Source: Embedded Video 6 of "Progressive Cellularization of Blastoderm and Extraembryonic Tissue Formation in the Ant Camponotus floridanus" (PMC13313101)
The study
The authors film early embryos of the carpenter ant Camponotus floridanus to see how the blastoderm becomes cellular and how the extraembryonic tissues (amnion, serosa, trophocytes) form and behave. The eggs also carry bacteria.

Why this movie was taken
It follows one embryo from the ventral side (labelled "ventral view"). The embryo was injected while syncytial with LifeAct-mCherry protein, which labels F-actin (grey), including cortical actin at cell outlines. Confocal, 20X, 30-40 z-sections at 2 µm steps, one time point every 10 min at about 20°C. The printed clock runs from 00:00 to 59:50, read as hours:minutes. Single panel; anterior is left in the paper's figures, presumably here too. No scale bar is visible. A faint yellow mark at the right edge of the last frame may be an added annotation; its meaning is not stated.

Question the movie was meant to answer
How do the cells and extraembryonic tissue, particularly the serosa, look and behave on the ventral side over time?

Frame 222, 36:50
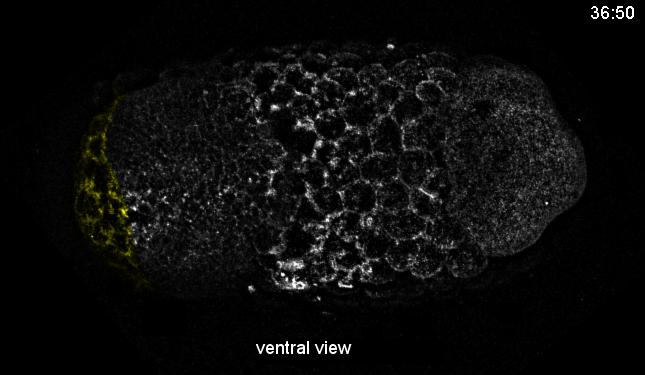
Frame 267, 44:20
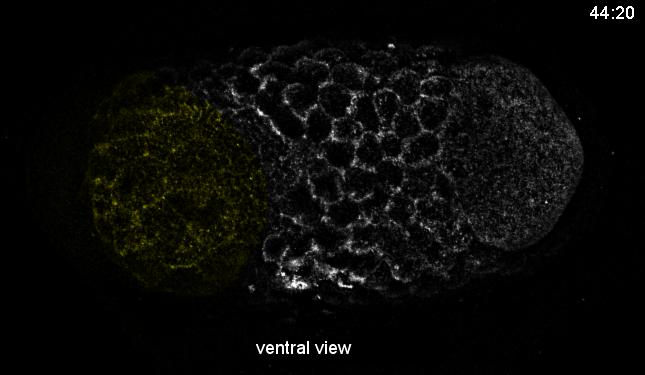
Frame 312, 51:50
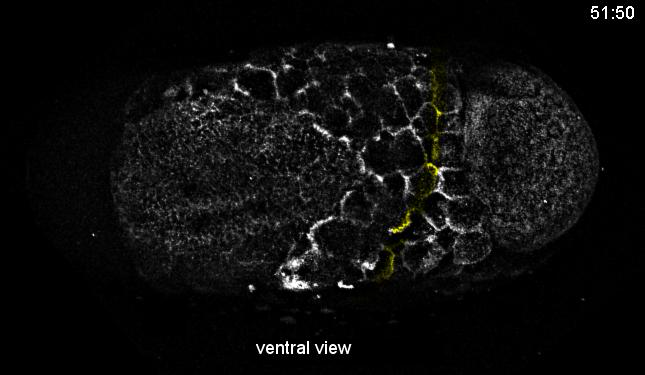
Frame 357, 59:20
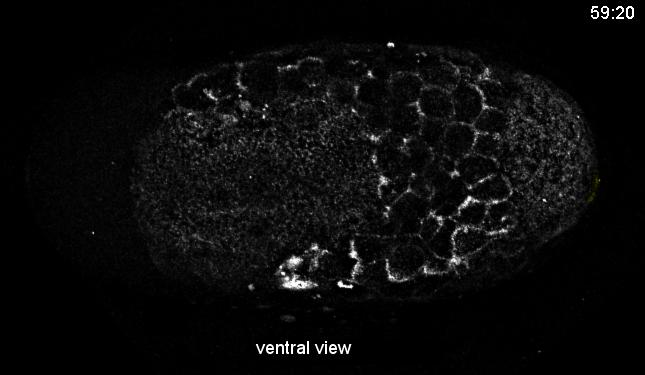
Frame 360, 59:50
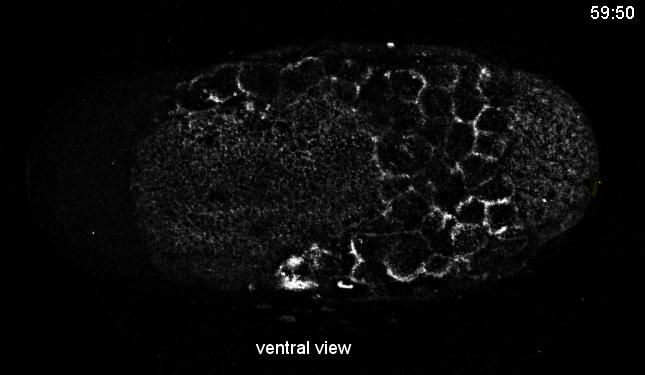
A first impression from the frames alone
The posterior mass makes an actin band before the serosa arrives and may help pull it over. Seen: by about 51:50 a broad, finely textured LifeAct band lies along the near rim of the posterior mass while much of the front is still over the large cells. Front and band then form one nearly straight line (about 54:00-55:30), the mass is necked, and the line sweeps poleward. Established: in zebrafish epiboly, an actomyosin band in the yolk syncytial layer ahead of the advancing sheet helps pull it. In Tribolium a cable forms in the serosal rim. Inference: in this ant the giant posterior territory may build the machinery in advance, so the substrate rather than only the serosa would drive closure.

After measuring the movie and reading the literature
Actin band forms ahead of closing ant serosa
In one carpenter ant embryo, the large posterior germline capsule brightened with actin along its near rim before the marked edge of the spreading serosa reached it (9 of 10 positions measured); whether this band pulls the serosa is untested, and the edge did not move faster than before.

Which tissue owns the band, and whether it pulls, could not be tested: there are no sections, membrane marker, myosin signal or cuts, and only one ventral embryo reaches this stage. The one available test of a pull, front speed, came out against it.

When the serosa closes over this embryo it must leave the trophocytes and climb onto a smooth posterior mass, which the paper identifies as germline capsule, made of very large cells that fuse. The first reader proposed that this mass makes an actin band before the serosa arrives.

The observation holds in that embryo. In an unpainted copy, a broad textured band lies on the capsule side of the furrow while trophocytes still stand between it and the front. Brightness jumps about 1.6-fold at frame 307/308, but rim-to-bulk contrast does not; it rises from frames 310-311 in the upper rows and 318-321 in the lower ones. Onset precedes the marked front in 9 of 10 rows, median 40 minutes. The front is the authors' hand marking, the main weakness.

Before contact the rim brightens by 33-116% in all ten rows and the far capsule dims in all ten, while row totals change by a median of about 6%. This fits redistribution better than bulk new assembly, but also leaves room for a change of shape. Texture just poleward of the band moves toward the front at 1.4, then 2.3 px per frame, against no such motion earlier, and an imposed brightness envelope does not reproduce it. Correlations are low and the two-frame lag is inconclusive, so flow is only suggested.

The front moves at 5-8 px per frame over the trophocytes, slows to about 3 as the band strengthens, then resumes at 5.5 and declines. Crossing a furrow could hide a modest pull, but nothing here shows one.

Trophocytes do not brighten ahead of the front. In a second, dorsal embryo the front crosses separate bacteriocytes with only a thin late line, though a slight gradient ahead is present. This comparison cannot establish that the band is special to the capsule.

The nearest known case is the zebrafish yolk syncytial band. Tribolium has a serosal rim cable, and Megaselia serosa pauses while coupled to yolk sac. Searches found no substrate band ahead of an insect serosa, and the source text, five figures viewed and supplement text do not mention one. What is new is one embryo's capsule-side band; ownership and function remain open.

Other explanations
1. The band is serosa: its own edge, or a thin serosa already lying unmarked on the capsule (about 18%). For: the authors paint the line as serosal edge from about frame 318; serosal rims carry actin in Tribolium and Megaselia; front positions here come from hand marking. Against: the early band is broad, ends at the capsule outline, and uncovered-looking trophocytes separate it from the marked front. The late thin line may well be serosal: a thin line also appears dorsally.
2. Optical or shape effect alone (about 15%): the rim becomes a steep wall as the mass is necked. For: the capsule outline changes, and row totals rise only about 6% before contact, so mere rearrangement or stretch of existing signal is possible. Against: rim doubles in 5 of 10 rows before contact.
3. Gain step at 307/308: rejected by the contrast test. A simultaneous small focus shift is not excluded, but the rise takes 10-15 frames and passes down the rim.
4. Serosa pushing cortex ahead of it: explains poleward sweep after contact, not onset before contact.
5. Every cell brightens just ahead of the front: not found in trophocytes; dorsal bacteriocytes are ambiguous.

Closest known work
Nearest, opened: PMC12912265, zebrafish epiboly. Actin and myosin flow toward the margin and form a band in the yolk syncytial layer that pulls the sheet. Same: actin band in a multinucleate substrate ahead of an advancing sheet. Differs: fish, myosin and cutting shown.
PMC7645651 (opened): Tribolium; actomyosin cable at the serosa-embryo boundary. Differs: rim cable, not a band in a separate substrate ahead.
PMC6231767 (opened): Megaselia; LifeAct enriched at the serosal edge, a pause, coupling to the yolk sac. Differs: no substrate band in the passages read.
PMC8585776 (abstract opening only): zebrafish yolk-cell contraction and membrane removal.
PMC13313101: source, opened; not reported.
Left as new: a capsule-side band in an ant ahead of the marked serosal edge, in one embryo.

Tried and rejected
Gain step as cause: no contrast jump. Yellow paint as cause: band present in the unpainted copy. Band speeds the front: not found. General brightening ahead of the front: absent in trophocytes. Net actin gain of 16%: cut back, since before contact the row totals rise only about 6%. First flow vectors were noisy, so repeated with high-pass texture, resampling, a synthetic shift recovered at -3 and an envelope control; the two-frame lag gave -4.6 with an interval spanning zero, so it does not confirm the flow.

